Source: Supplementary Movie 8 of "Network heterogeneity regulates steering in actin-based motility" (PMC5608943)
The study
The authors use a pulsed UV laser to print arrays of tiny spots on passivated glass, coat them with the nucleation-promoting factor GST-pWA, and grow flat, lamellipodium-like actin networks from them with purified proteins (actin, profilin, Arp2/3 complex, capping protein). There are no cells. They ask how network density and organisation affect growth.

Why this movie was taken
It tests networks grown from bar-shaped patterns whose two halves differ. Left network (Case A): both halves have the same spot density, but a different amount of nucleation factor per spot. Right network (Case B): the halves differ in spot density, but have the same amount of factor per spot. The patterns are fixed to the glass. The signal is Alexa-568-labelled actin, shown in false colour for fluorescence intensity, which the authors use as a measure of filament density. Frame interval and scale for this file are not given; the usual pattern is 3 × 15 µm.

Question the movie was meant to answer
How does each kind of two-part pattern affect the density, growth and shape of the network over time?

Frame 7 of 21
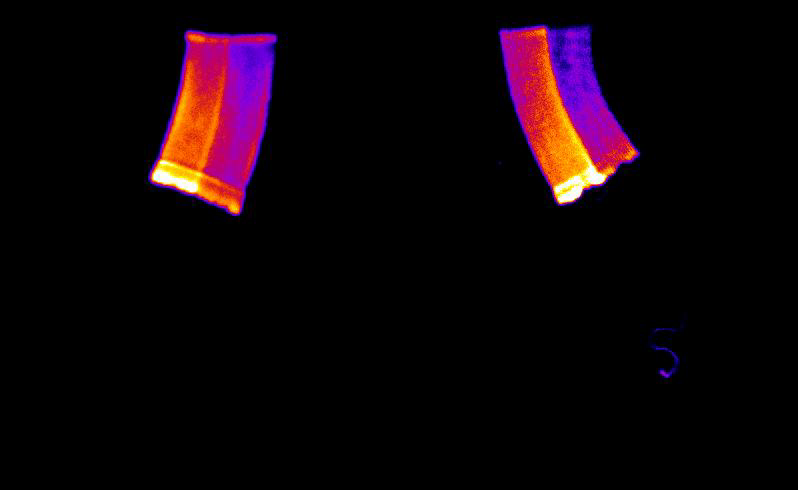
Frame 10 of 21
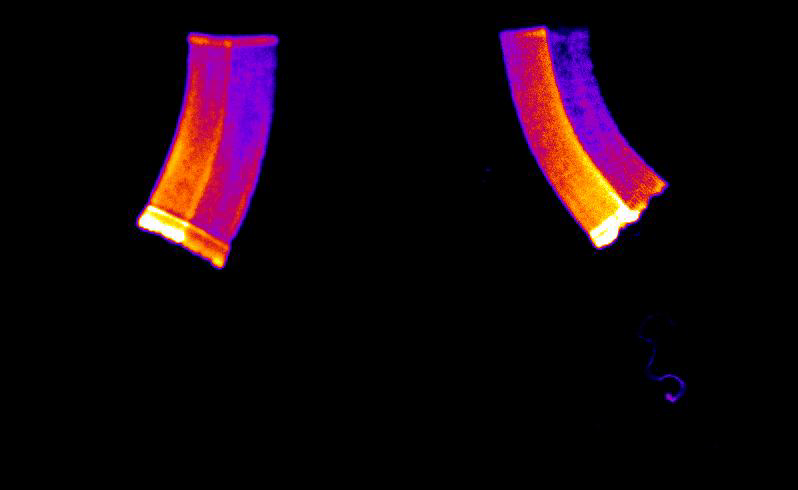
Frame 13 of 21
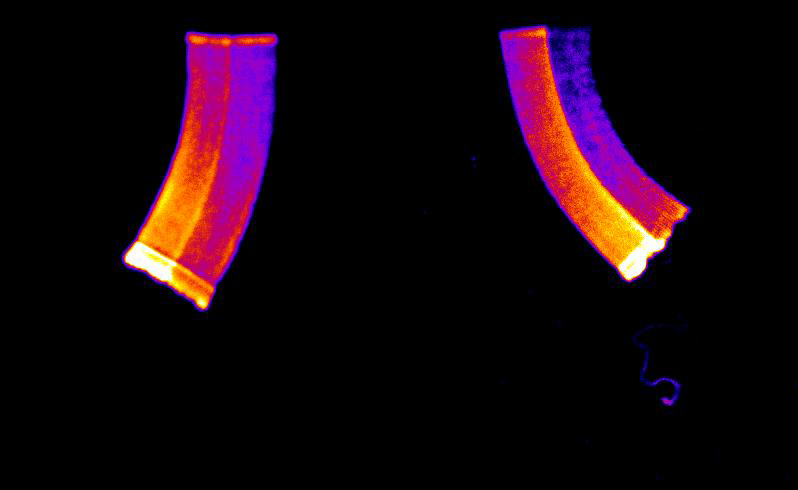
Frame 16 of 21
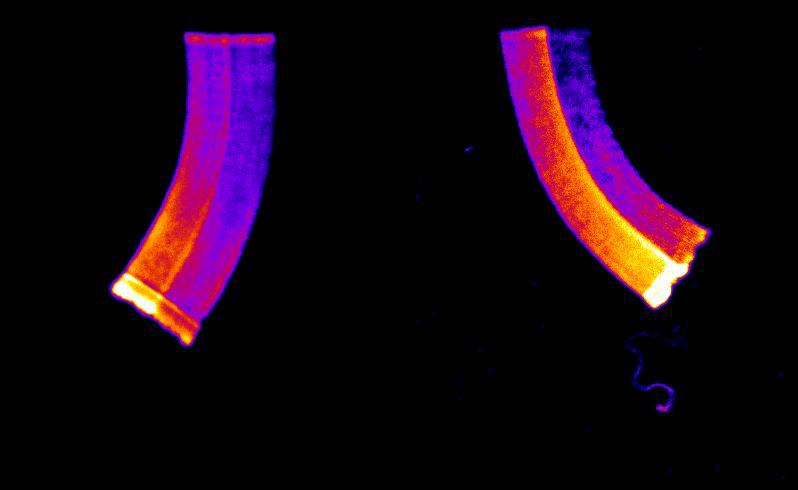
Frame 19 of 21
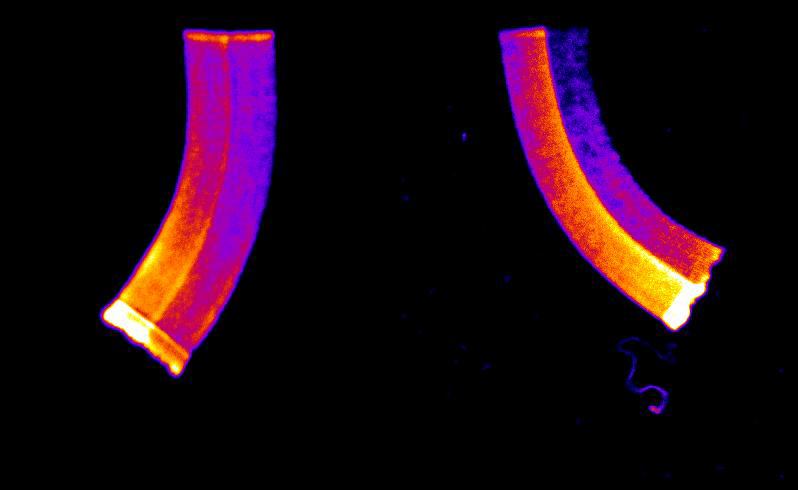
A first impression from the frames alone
Opposite density profiles across the seam: the dense half is densest against it, while the sparse half is at its thinnest and most perforated near it. Frames: in the dense half, actin signal peaks at the seam and falls toward the free side, already from frame 1. From about frame 7, the darkest patches of the sparse half lie close to the seam near the bar. Inference: the fast dense half may be held back and compacted at the seam while it stretches and dilutes the slow half. The seam would then change density through mechanics as well as nucleation. Competition is an alternative, with the dense half drawing monomer or Arp2/3 complex from its neighbour. Uneven coating or printing is the plain alternative. Case A gives a useful contrast: if strain alone set density, its slow dense half should thin at the seam, yet it carries a bright line there. A purely mechanical account is therefore incomplete.

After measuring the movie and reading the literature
Two bent actin sheets graded across each half
In the two curved, two-part actin sheets of this movie, each of the four halves is on average denser on its side facing the inside of the bend and thinner on its outer side; the cause is untested, and could be mechanical coupling between the halves as they assemble or uneven printing of the nucleator.

The decisive tests could not be run from these files: nucleator on the same two-part bars, each half grown alone, and speed or load across the width. What follows separates what is seen from what is inferred.

Seen. In Case B the dense half is brightest at the seam and fades to its free edge; the near-bar ratio rises from 1.23 to 1.54. The sparse half is thinner on its seam side at the bar in 11 of 11 sampled frames, but the lowest point lies about 4-6.6 um in, and the trough reverses in 3 of 10 samples just downstream. Holes avoid the free edge but are not centred on the seam.

The first reader took Case A as evidence against mechanics. Beside a narrow bright line, its slow dense half does thin toward the seam over most of its length, although this reverses at the bar in late frames. Averaged along each network, 4 of 4 halves in 2 networks are denser toward the inside of the bend, even though the dense half is outside in B and inside in A. Two of 3 bent homogeneous networks agree; the third is flat, and the graded networks of SM9 do not decide. Tracked material mostly keeps its ratio after leaving the bar, so the gradient is largely set at assembly.

Inferred. Joined halves must share a velocity profile; network held back would be compacted and network pulled forward diluted. Simple dilution gives the right sign but only about a quarter to a third of the dense-half gradient. Load adaptation (PMC9328761) could supply the rest.

Against. Local curvature does not follow local gradient, and in B the younger, straighter network has the steeper dense-half gradient. Some tracked ratios drift, one tracked depth of B has no trough, and B's youngest sparse windows in frame 21 reverse. Part of the B gradient is there in frame 1. Uneven printing or coating therefore remains a strong rival, and sequential coating could explain the bright line in A. Monomer competition fits less well because the dense half's free edge behaves oppositely in A and B.

The source prints these networks in Fig. 6b,c without plotting or discussing the gradients, and its model uses mean speeds per half. The nearest paper, PMC6417862, models the halves as attached elastic beams. Mechanical coupling is known; a within-half density gradient ordered by bend direction is what is left as new, at n = 2 networks and with cause unproven.

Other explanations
1. Uneven nucleator printing or coating (0.33). For: B gradient present in frame 1 and fixed to the pattern; Case A halves were printed and coated in sequence (Methods), which could give the bright seam line; SM9 bright lines lie at strip borders, 6/6 networks; in homogeneous networks a coating gradient could itself cause the bend, reversing cause and effect. Against: Fig. 3c shows even nucleator on single 15 um patterns, though not on these bars; the B ratio grows 1.23 to 1.54 on an unchanging pattern, but falling overall signal with an additive offset could do this.
2. Diffusive competition for monomer or Arp2/3 (0.12). For: the model puts lowest monomer in or near the dense half (Supp. Fig. 9). Against: the dense half's free edge is thinner in B yet denser in A; A's sparse half is generally not thinner beside its dense neighbour (seam/free mostly 1.0-1.2, lowest 0.92). Arp2/3 was not measured.
3. Optics/display: halo, black-level clipping, colour inversion (0.08). For: B dense seam-minus-free difference stays about 35-42 units along frame 21. Against: slopes span a half (about 15 um) and reverse between A and B.
4. Later stretching of finished network (0.05). Against: tracked ratios mostly persist, and the B sparse d60 trough becomes shallower, not deeper.

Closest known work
PMC6417862 (eLife 2019, opened; nearest, follow-up with the same kind of network): Case B-type network modelled as two attached elastic beams of different speed and stiffness. Same: mechanical coupling of the halves. Left as new: a density gradient within each half, ordered by bend direction; in the passages read, density is taken as uniform in each half.
PMC9328761 (eLife 2022, opened): load makes branched networks slower and denser through slower capping. Same: stress sets density at assembly. Differs: external uniform load, no bending or joined networks.
PMC5608943 (source, opened): steering without the gradients.
PMC3486854 and PMC2738636 (search results only): stress in actin gels on beads.
PMC13015326 (preprint, search result only): interface stress and Arp2/3-branched density in cells.

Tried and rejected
Later stretching as main cause: disfavoured by material tracking, with drifts noted. Pure geometric dilution: right sign, too weak. Local curvature versus local gradient: no consistent correlation, partly opposite in B. Seam-centred perforations: not supported. SM9 sawtooth: strip minima at 33-65% of strip width in the inner strips, 60-88% in the few outermost intervals, no consistent asymmetry. First straightening run folded back past the network end and was replaced.

